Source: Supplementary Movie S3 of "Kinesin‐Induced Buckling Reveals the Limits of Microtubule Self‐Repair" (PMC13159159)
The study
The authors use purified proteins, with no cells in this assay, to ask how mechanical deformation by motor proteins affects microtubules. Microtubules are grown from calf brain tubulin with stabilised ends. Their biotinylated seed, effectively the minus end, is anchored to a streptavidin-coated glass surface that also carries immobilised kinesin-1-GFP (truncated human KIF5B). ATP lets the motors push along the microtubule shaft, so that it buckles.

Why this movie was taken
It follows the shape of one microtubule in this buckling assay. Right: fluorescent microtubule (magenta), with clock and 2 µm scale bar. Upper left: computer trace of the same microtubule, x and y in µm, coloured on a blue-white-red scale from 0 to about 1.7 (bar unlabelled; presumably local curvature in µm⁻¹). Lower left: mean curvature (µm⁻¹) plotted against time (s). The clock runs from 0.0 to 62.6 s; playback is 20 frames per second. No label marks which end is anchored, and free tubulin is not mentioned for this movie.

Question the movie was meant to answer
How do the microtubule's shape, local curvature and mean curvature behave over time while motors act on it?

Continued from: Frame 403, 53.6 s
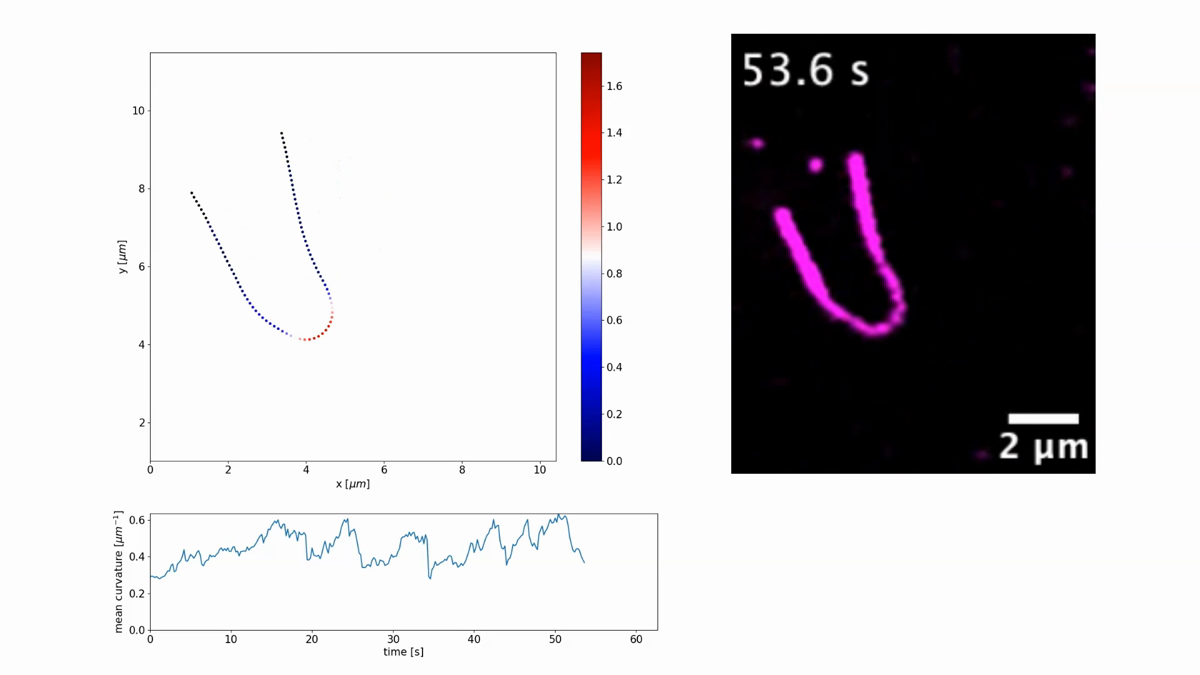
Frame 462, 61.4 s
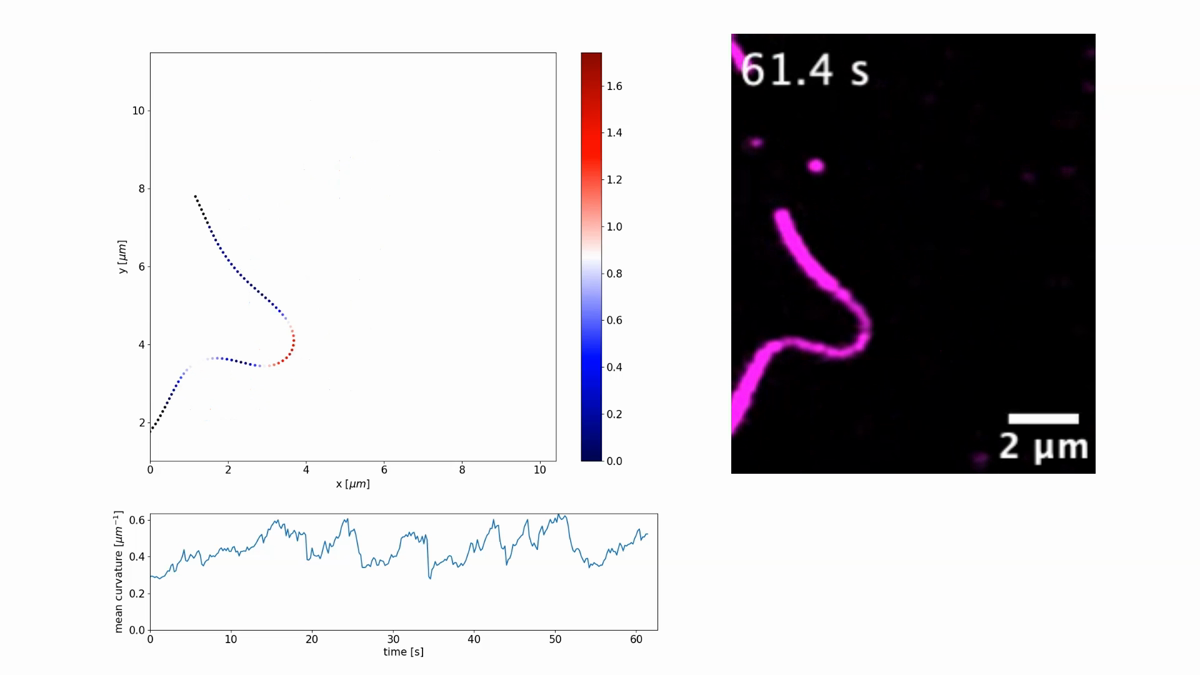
Kinesin builds a seventh two-bend S, this time while the anchored stretch hardly turns. Until 57.6 s the free arm is pushed inward at about 0.9–1.2 µm/s, broadly within stepping speed. The hairpin first widens to about 1.0 µm⁻¹ and mean curvature bottoms near 0.35. From 56.2 s a counter-bend forms about 3 µm from the still tip, near where bright shaft meets dim. Contacts probably hold the first stretch, so buckling starts beyond it.

From 58.0 to 59.6 s the free arm swings about 70° and the S tightens; mean curvature reaches about 0.54 µm⁻¹ by 60.4 s. The arm then swings through another 95° or so by 61.0 s, its tip at roughly 10 µm/s, far too fast for stepping, so its motors probably let go. The outer bend eases from about 1.7 to 0.8 µm⁻¹ while the bend nearer the anchor sharpens from about 1.1 to 1.6: strain shifts between sites instead of being lost. The final 0.52 µm⁻¹ may be slightly high, because part of the straight free arm lies outside the traced view.

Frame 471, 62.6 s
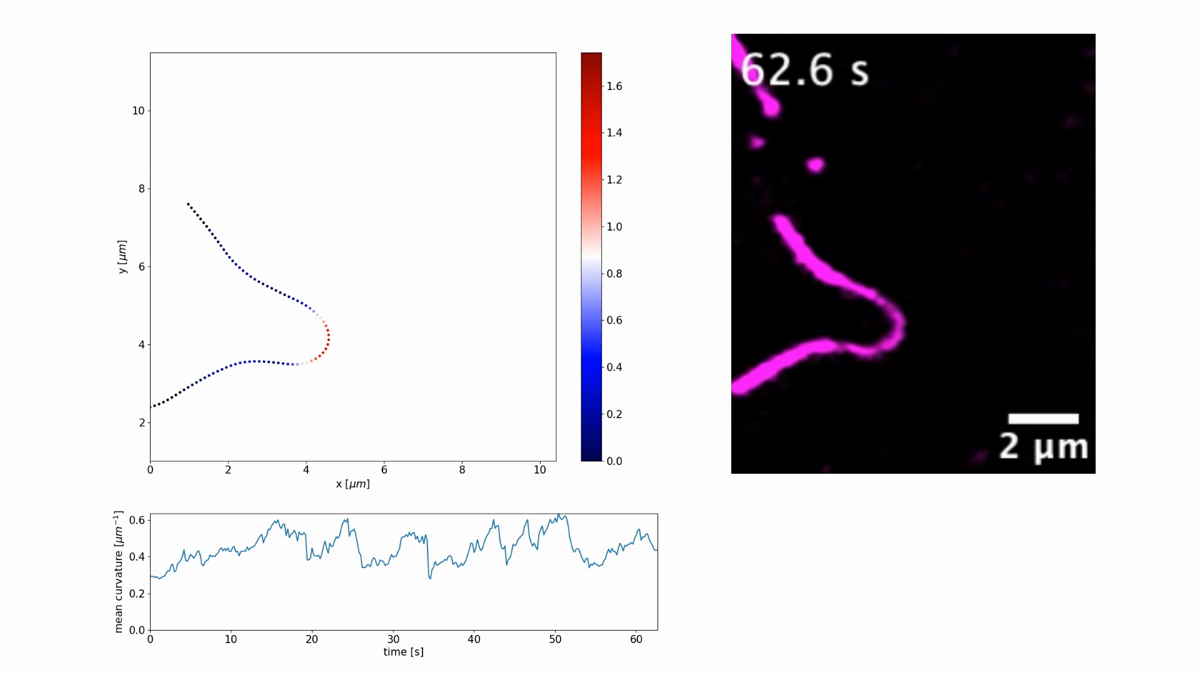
Kinesin feeds the free arm inward while the outer bend of the seventh S opens, so the microtubule moves toward a hairpin but has not fully reached it when the movie ends. The bright-to-dim junction on the arm advances about 1.5 µm in 1.2 s. Another microtubule gliding in nearby covers a broadly similar distance, so stepping can explain this feeding.

The arm also swings about 40° and the outer bend eases from roughly 0.8 to 0.4–0.5 µm⁻¹. This is gradual, unlike the earlier snaps, so motors may be realigning the arm rather than all letting go. The surviving bend shifts outward by about 0.9 µm and stays near 1.6 µm⁻¹, while the anchored arm bows slightly, perhaps starting another counter-bend.

Mean curvature falls from 0.52 to about 0.43 µm⁻¹, partly because more straight arm is now traced. Over the movie it cycles between roughly 0.28 and 0.63 without steady accumulation, consistent with repeated elastic loading and release, though hidden lattice damage remains possible.

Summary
Glass-bound kinesin-1 walks toward the microtubule's plus end, pushing the shaft toward its minus end. With that end apparently held, the shaft buckles instead of gliding away. It starts as a hairpin (0.0 s); by 12.6 s that bend is fading while a counter-bend nearer the still tip takes over. The same exchange then repeats. Each time, the free arm is fed inward at about 1–1.6 µm/s, a bend of opposite sense forms nearer the anchor and travels toward the free end, and the outer bend is lost. Losses came near 14, 19, 26, 34 (within 0.2 s), 44 and 53 s. One around 47–49 s was replaced at once by new bending, and another was under way at 62.6 s. Recoil often outran gliding, so stored elastic energy, freed when motors let go, probably drove it. The still tip shifted little while its stretch turned, suggesting a pivoting seed. The shaft never visibly broke.

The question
The movie answers the question clearly for this one microtubule, but only partly for cause. Its shape alternates between a one-bend hairpin (28.6 s) and a two-bend S (42.2 s). Local curvature stays near zero in the arms and peaks at roughly 1.1–1.7 µm⁻¹ in short, moving bends, sharpest near 42–43 s, where the trace reaches the top of its scale. Mean curvature fluctuates between about 0.28 and 0.63 µm⁻¹, rising gradually and often falling abruptly. Its 34.4 s minimum matches the start, and 62.6 s shows no steady accumulation. The average at 62.6 s omits shaft outside the view. Another movie of this same microtubule, labelled as regular flagella-like oscillation, spaces the same images 1.5 times further apart. Absolute speeds could therefore be a third lower (gliding near 0.9–1.0 instead of 1.4 µm/s), but shapes, curvatures and comparisons with the gliding microtubule stand. Motors are not visible and no motor-free control is shown, so motor release is inferred and hidden lattice damage remains possible.

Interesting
1. The microtubule beats. Bends of alternating sense travel outward at about 0.4–0.8 µm/s, and successive surviving hairpins mostly curve in opposite directions (28.6 versus 62.6 s). In simulations of filaments pinned at one point, motors near the pin transiently clamp the shaft and turn rotation into beating (PMC12056559). The anchored stretch lying straight behind each outgoing bend (34.2, 42.2 s) fits that idea, but clamping motors are not seen. I am confident of the pattern, less so of the mechanism. Curvature kymographs across ATP levels, motor densities and shaft lengths would test it.

2. The sharpest bends fall in the dimmer middle shaft, and corners linger where it meets the bright free arm (about 47 and 52 s). The stabilised ends may be stiffer, or compression may simply peak mid-shaft. Against a large stiffness difference, the bright anchored stretch itself bends to about 1.6 µm⁻¹ near 23.5 s. My confidence is moderate. Matching labelling throughout, changing segment lengths and measuring the stiffness of each segment would separate these.

3. In the collapses to a hairpin, the outer bend disappears while the one nearer the anchor survives. The outer bend has by then reached about 7 µm along the shaft, near the bright free arm. Perhaps that short arm has too few motors to resist recoil, or the bend simply runs out of the free end. I am confident of the asymmetry, moderately so of the cause. Imaging single kinesin-GFP contacts and varying motor density would show whether detachment precedes each snap.

